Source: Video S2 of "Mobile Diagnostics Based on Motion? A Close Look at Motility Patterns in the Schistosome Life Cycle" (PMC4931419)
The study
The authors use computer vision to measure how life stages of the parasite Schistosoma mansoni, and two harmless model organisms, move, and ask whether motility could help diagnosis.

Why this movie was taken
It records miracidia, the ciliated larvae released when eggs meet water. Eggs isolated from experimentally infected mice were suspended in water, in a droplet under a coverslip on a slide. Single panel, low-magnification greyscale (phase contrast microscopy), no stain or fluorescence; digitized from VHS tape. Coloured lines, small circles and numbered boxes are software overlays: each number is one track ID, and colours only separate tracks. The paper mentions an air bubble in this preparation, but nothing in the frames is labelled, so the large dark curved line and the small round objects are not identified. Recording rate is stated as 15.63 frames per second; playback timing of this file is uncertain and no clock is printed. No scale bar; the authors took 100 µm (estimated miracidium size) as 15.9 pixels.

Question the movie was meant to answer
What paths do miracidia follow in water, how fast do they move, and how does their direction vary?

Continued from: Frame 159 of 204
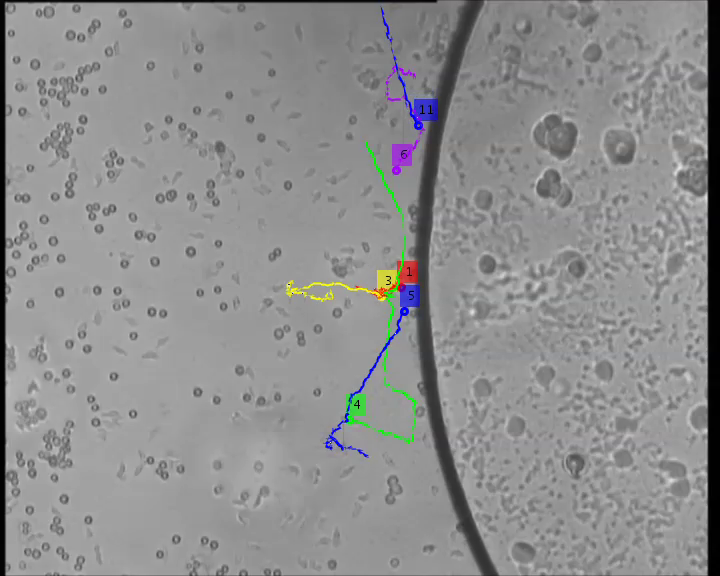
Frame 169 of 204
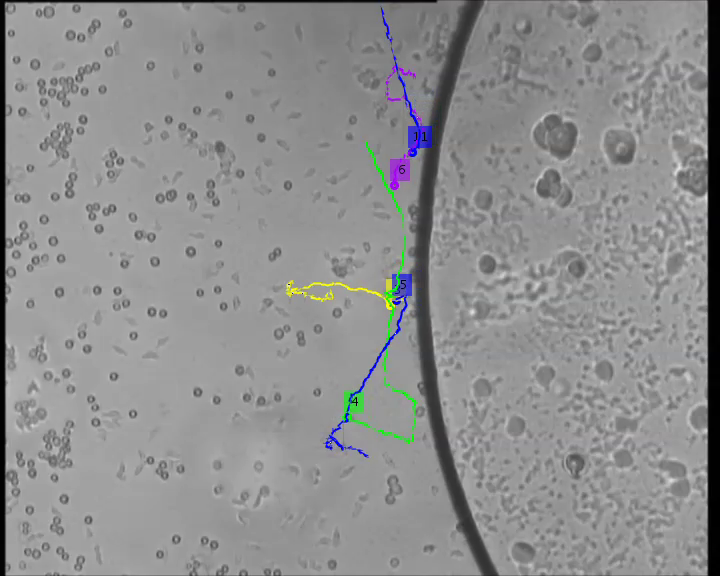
Candidate 11 turns at the boundary with little loss of speed. It straightens alongside the edge about half a body length short of it, then bends away, covering about two body lengths at a fairly even 0.3 mm/s or so on the stated calibration. Its cilia probably keep beating steadily while the wall, through contact too slight to see or fluid forces, or active steering redirects it. It leaves almost along candidate 6's earlier exit path, which fits a common wall effect; flakes nearby do not move along that path, so a guiding current is unlikely. Candidate 6 creeps about one body length and now runs more nearly alongside the edge.

Candidate 5 resumes its run along the edge until it reaches candidate 1, and track 1 ends there. Its marker then shifts abruptly inward toward 3, which creeps closer. With three bodies crowded together, that shift is more likely a marker slip than a turn, and from here track 5 may no longer be on the same body. The loss of track 1 gives no evidence of swimming or death.

Candidate 4's retreat stops: its marker advances about half a body length and then falls back, probably a pause or tracking wobble.

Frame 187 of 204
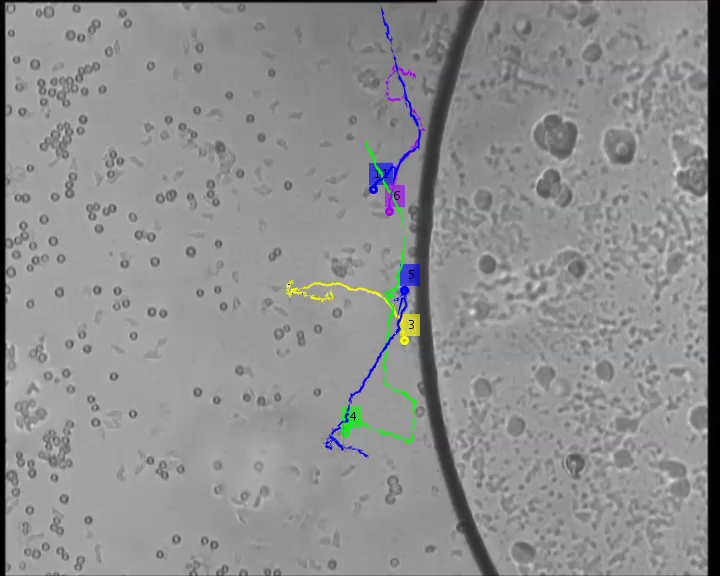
Candidate 3, probably a live miracidium, turns near the boundary and swims alongside it, opposite to 5's earlier course. It covers over two body lengths, averaging roughly 0.2 mm/s on the stated calibration. Ciliary thrust persists through the turn, so the wall seems to redirect it, though active steering is possible.

Track 5 goes back beside the edge and almost stalls close to where candidate 1 had been resting. The stall may therefore belong to that still body, with the label having switched in the crowd, rather than to a larva that stopped swimming.

Candidate 11 keeps leaving the boundary, but its marker jumps close to 6, then partly back before moving smoothly away at about 0.3 mm/s. The doubling-back is probably a tracking slip, not a reversal of the ciliary beat. Candidate 6 creeps steadily nearly two body lengths, nearly parallel to the edge. Candidate 4 has not resumed its retreat; it creeps about one body length.

Candidates 3, 4, 6 and 11 now share a component along the boundary, but at unequal speeds and past flakes that do not move that way, so drift is an unlikely cause.

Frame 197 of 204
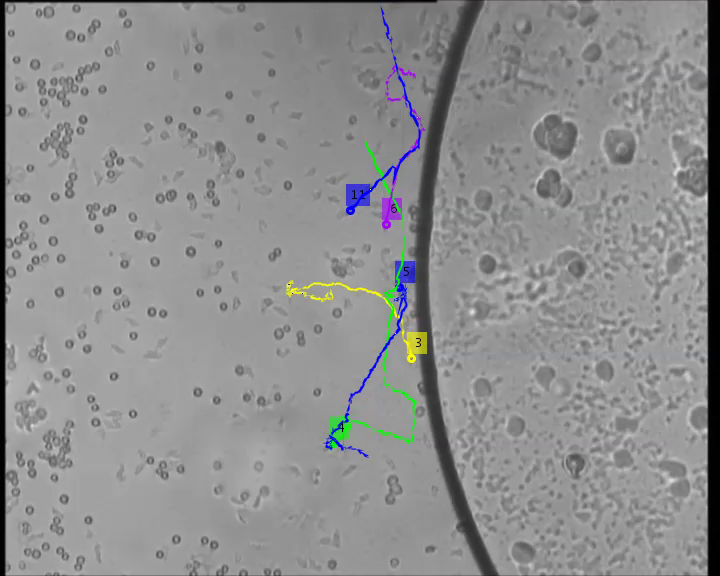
Candidate 11 keeps swimming on a straight, steady course away from the boundary, covering about two body lengths at just over 0.3 mm/s on the stated calibration. Its cilia are probably still giving balanced thrust, and this smooth run supports reading its earlier doubling-back as a tracking slip. It pulls away from nearby candidate 6, which creeps only about one body length along the edge, so drift cannot explain 11's motion.

Candidate 3 continues alongside the boundary at roughly its previous pace and edges closer to it, within about half a body length. Contact or fluid forces may be holding it there, though it could be steering. Candidate 4 resumes its retreat by about a body length, with much of the shift in a brief advance that could be a burst of thrust or a marker slip.

Candidates 3, 4, 6 and 11 still advance the same way along the boundary, but flakes beside them stay in place, so their common direction is probably coincidence or a shared response to the wall. Track 5 only wobbles near candidate 1's old resting place and shows no sustained swimming.

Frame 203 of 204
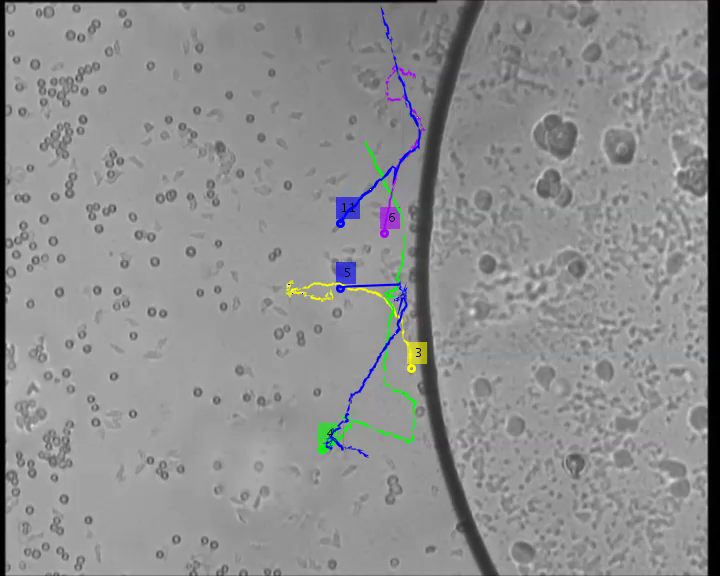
Candidate 11, the clearest swimmer at this point, keeps its heading into open fluid. It covers about one body length at just under 0.3 mm/s on the stated calibration, slightly slower than its previous run, so its cilia are probably still giving balanced thrust. Candidate 4 also moves almost a body length away from the edge, a little more slowly. That makes renewed swimming more likely than a marker slip.

Candidate 3 still slides alongside the boundary at about 0.2 mm/s without turning off, and 6 creeps at a similar rate. These four still share a direction along the edge, but their headings and speeds differ and the flakes between them do not move, so a common current is unlikely.

Candidate 5 has not shown a burst of swimming. Its track leaps about three body lengths in one step, equivalent to about 5 mm/s, then almost stops, so the marker has probably switched to another object. That leap should be left out of any speed or turning estimate.

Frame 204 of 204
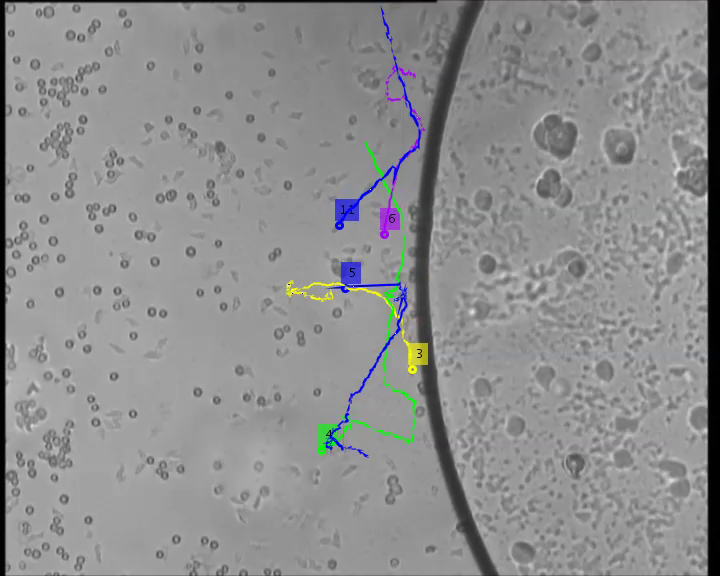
The larvae show no clear change in swimming over this last step. Candidate 11 advances about a seventh of a body length on its existing heading, while 3, 4 and 6 shift by no more than marker jitter. Candidate 5's track now reaches over a body length beyond its marker, which has moved back toward the boundary. This overshoot and return further supports a tracking error rather than a burst of ciliary thrust.

Across the movie, the clearest swimmers, 2, 4 and 11, make fairly straight runs broken by slowing and turns, some beside the boundary and some in open fluid. Walls therefore probably redirect larvae that can also steer themselves. Their sustained speeds, mostly 0.2–0.4 mm/s, depend on the stated calibration and uncertain timing. Confinement, ageing or weak beating could explain why they fall below the 2.2–2.4 mm/s measured for freshly hatched larvae [PMC3040701]. Tracks 3, 5 and 6 are slower, at about 0.1–0.2 mm/s. Drift is an unlikely cause, because untracked flakes beside them barely moved throughout, but their bodies are hard to see and the identity of 5 is doubtful after it met candidate 1.

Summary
Miracidia swim by beating the cilia on their epidermal plates and probably steer by changing that beat or bending the body. They do not feed and die within about 12 hours unless they infect a snail [PMC11349301], so each path is a search made on limited energy. The clip lasts about 13 s if 15.63 frames per second applies. Two slender bodies, later tracked as 2 and 4, were already gliding along their own axes in the first six frames. By 1.5 s (frame 25), both had swum more than three body lengths past stationary objects. Candidate 4 met the curved boundary near 2.5 s, nearly stalled, then ran alongside and left it by 4 s. Candidate 2 slowed, turned sharply away from any wall and reached the edge of view. By 7 s (frame 111), candidate 4 had slowed, turned and regained speed. Candidate 11 swam in near 8 s, turned at the boundary around 10–11 s and headed away. Candidate 3 ran to the boundary and was following it by 12 s. Candidates 5 and 6 moved more slowly. Track 5 became unreliable once it met candidate 1, which never clearly swam.

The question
The movie answers this partly. The clearest swimmers make fairly straight runs separated by slowing and turns, rather than tight circles (frames 63, 111, 159 and 204). They sustain mostly 0.2–0.4 mm/s on the stated calibration, well below the 2.2–2.4 mm/s measured for freshly hatched larvae [PMC3040701]. Timing, scale and confinement could all bias this. Direction varies in two settings: larvae turn alongside or away from the boundary (4 by frame 63, 11 by frame 169, 3 by frame 187), and 2 and 4 also turn in open fluid (frames 63 and 111). Drift is an unlikely cause, because untracked flakes beside the paths moved less than a fifth of a body length in any interval, without a shared direction, although some may be held by the glass. Few tracks and marker errors, such as 5's leap near the end, prevent reliable population values. Candidate identities also remain inferred from movement and, for the clearest bodies, slender shape.

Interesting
First, larvae often run alongside the boundary before leaving it. Fluid forces, contact or steering could guide them; in models, walls control the orientation of microswimmers [PMC10300678]. Such edge-following might help a larva explore surfaces. I am moderately sure of the pattern but not its cause. Tracking larvae near glass walls and air interfaces, with inert beads to measure flow, would test it.

Second, slowing preceded turns in open fluid in two larvae: 4 fell to about 0.1 mm/s before turning (frames 80–111), and 2 did the same as it turned (frames 40–63), though a small flake lay nearby. Slowing may be part of a steering manoeuvre, for example a change in ciliary beat. My confidence is low to moderate. High-speed, higher-magnification imaging of cilia and body bending would show which changes first.

Third, 11 left the boundary almost along 6's earlier route (frames 159–204). This could reflect a shared wall effect or, more speculatively, a chemical trail; still flakes make local flow less likely. My confidence in any biological link is low, because 11's marker also jumped toward 6. Manual retracking, beads and releases of single larvae versus pairs would separate these.

